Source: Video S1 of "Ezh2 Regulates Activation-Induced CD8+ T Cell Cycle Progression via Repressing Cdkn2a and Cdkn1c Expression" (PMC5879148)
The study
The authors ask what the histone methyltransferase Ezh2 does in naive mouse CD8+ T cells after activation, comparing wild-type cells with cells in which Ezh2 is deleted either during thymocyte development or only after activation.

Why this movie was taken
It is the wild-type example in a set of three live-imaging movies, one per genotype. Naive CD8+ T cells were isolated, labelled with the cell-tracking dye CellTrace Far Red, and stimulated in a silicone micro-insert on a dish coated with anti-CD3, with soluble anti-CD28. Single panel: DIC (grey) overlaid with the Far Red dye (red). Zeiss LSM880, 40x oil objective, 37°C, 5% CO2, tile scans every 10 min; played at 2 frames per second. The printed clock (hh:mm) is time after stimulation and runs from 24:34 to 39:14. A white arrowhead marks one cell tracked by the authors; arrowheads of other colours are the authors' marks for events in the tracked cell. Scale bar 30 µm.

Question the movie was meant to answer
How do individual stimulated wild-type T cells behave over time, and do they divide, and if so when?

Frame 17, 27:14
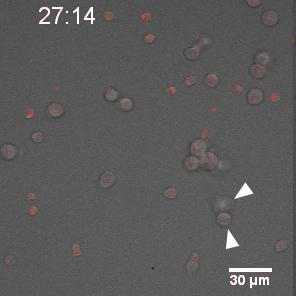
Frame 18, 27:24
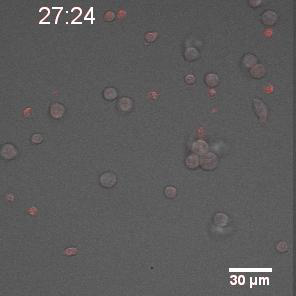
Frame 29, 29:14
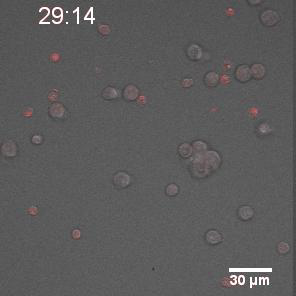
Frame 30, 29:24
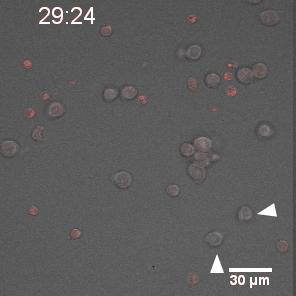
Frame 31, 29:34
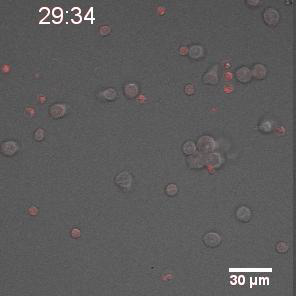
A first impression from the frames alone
After each well-followed division, one sister lifts out of the focal plane while the other stays on the anti-CD3. Seen: after the first division both daughters are sharp at 26:34, then one stays sharp and its sister is blurred beside it at 27:04 to 27:24. At 37:04 both second-generation pairs again show one sharp and one blurred cell. The probable untracked pair does the same at 33:04. Inference: division may place or leave one daughter off the antibody, so two sisters would briefly receive unequal T cell receptor signal. Established: asymmetric fates of CD8+ T cell daughters have been proposed from a first division next to an antigen-presenting cell. The notes treat lifting as an event in single pairs, but its recurrence suggests a rule. Caveat: unrelated blasts also lift and pivot, and no fate difference is visible here.

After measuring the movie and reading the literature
Lifting after division is occasional, not a rule
One dividing mouse T cell had a daughter that went out of focus beside its sister for about 50 minutes, but in 6 of 11 divisions neither sister visibly lifted, and one of two touching pairs that had not just divided did the same thing.

When an activated T cell divides on an antibody-coated dish, both daughters could keep touching the antibody or one could lose contact. The first reader saw one sister go out of focus after each well-followed division and suggested a rule. Whether the blurred sister really loses antibody contact cannot be tested here: there is one DIC plane and no contact or signalling readout.

The first tracked division does show the event. Both daughters are sharp at 26:34 and 26:44. From 26:54 to 27:34 one is an unsharp glow while its sister keeps a crisp rim; by 27:54 both are sharp and apart. A sharpness ratio agrees: 0.33-0.48 against 0.59-0.86. In this one case the timing argues against placement by cytokinesis, because the daughters first sit side by side in the focal plane. The blurred cell then appears on different sides of its sister; that it climbs is inference.

The rule fails on counting. In the second generation the blur is limited to isolated frames, and in the untracked pair it is mixed with elongation. Two divisions the reader did not count stay visibly in plane. In the knockout movies one of five divisions shows a brief overlap. Over eleven divisions, one has a sustained lift, four have brief ones and six none; one borderline reading could move a pair from none to brief.

The reader's other test was whether touching pairs that are not new sisters lift as often. Two such pairs give opposite answers. The upper-right pair, not seen to divide through 32:24, has one cell blurred in all scored frames from 24:54 to 27:04, and again at 31:44-32:24. The left pair has no blurred cell in 45 consecutive frames. Both have unequal dye, so they are probably unrelated. Recent division is therefore not needed, but a raised frequency after division stays open. Older sister pairs in the other movies show no clear lift.

The best reading, at about 70%, is that loosely held blasts sometimes climb or pivot on whichever cell they touch. A looser link to recent mitosis has about 20%. Cause and consequence are untested.

The source paper reports only division times, and its Figure 8A stops before the lift. The nearest paper opened shows one daughter anchored on an anti-CD3 spot while the other leaves, as one of three patterns, with more unequal receptor partition. What this movie adds is one clear out-of-plane example.

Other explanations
1. Division itself leaves one daughter off the anti-CD3, as a rule: under 5%. For: the sustained lift follows the tracked first division. Against: it starts only after both are in plane (n=1); 6 of 11 divisions show none; control pair B lifts without a recent division.
2. Lifting is more likely, but not obligatory, in the hour or so after mitosis (for example weaker adhesion after rounding): about 20%. For: control pair A 0/45 frames; lifts cluster after the reader's four divisions. Against: control pair B; 0 of 2 divisions in Video 2 and 1 of 3 in Video 3. Two control pairs cannot decide it.
3. Focus or tile artefact: under 3%. Against: the touching sister and neighbours stay sharp in the same frames.
4. Genotype or field effect: 4 of 6 wild-type divisions and 1 of 5 knockout divisions show any lift; one field each, different clock times and crowding, so not testable.
5. Control pair B is an older sister pair: possible. Unequal dye argues against it; even so its later lift would be over 7 h after division.

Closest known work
Nearest, PMC3954838 (opened): CD4+ T cells dividing on anti-CD3 spots in an ICAM-1 field, imaged every 30 s. One of three patterns is a daughter anchored on the activation site while the other moves away, with more asymmetric TCR partition. Same: the two daughters can differ in contact with an anti-CD3 surface, as one outcome among several. Differs: lateral movement off a spot, CD4 cells, molecular readout. What is left as new: one sustained out-of-plane example on a uniform coat in CD8 cells, without contact or fate data.
PMC8113513 (opened): CD8 cells fixed in mitosis on ICAM-1/anti-CD3/anti-CD28 plates show asymmetric division; no lifting.
PMC4725917 (opened in part): aPKC and asymmetric first CD8 division, may need APC contact; no lifting.
PMC5775504 (abstract only): stable and motile contact on stimulatory surfaces.
No paper on a daughter lifting beside its sister was found (title and abstract search only).

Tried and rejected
Raw fine-band energy without normalisation: confounded by dye overlay and neighbours, replaced by the ratio. Automated census of blurred objects (153 hits): missed known lifts and flagged sharp cells. Auto-tracking of long-standing sister pairs in Videos 2 and 3: markers slip in some frames, so only the tiles are trusted there; control pair A tracked well. Focus drift: neighbours stay sharp. Dye inequality between daughters: pair means nearly equal in scored sister pairs of Videos 1 and 3. Genotype comparison: numbers too small.

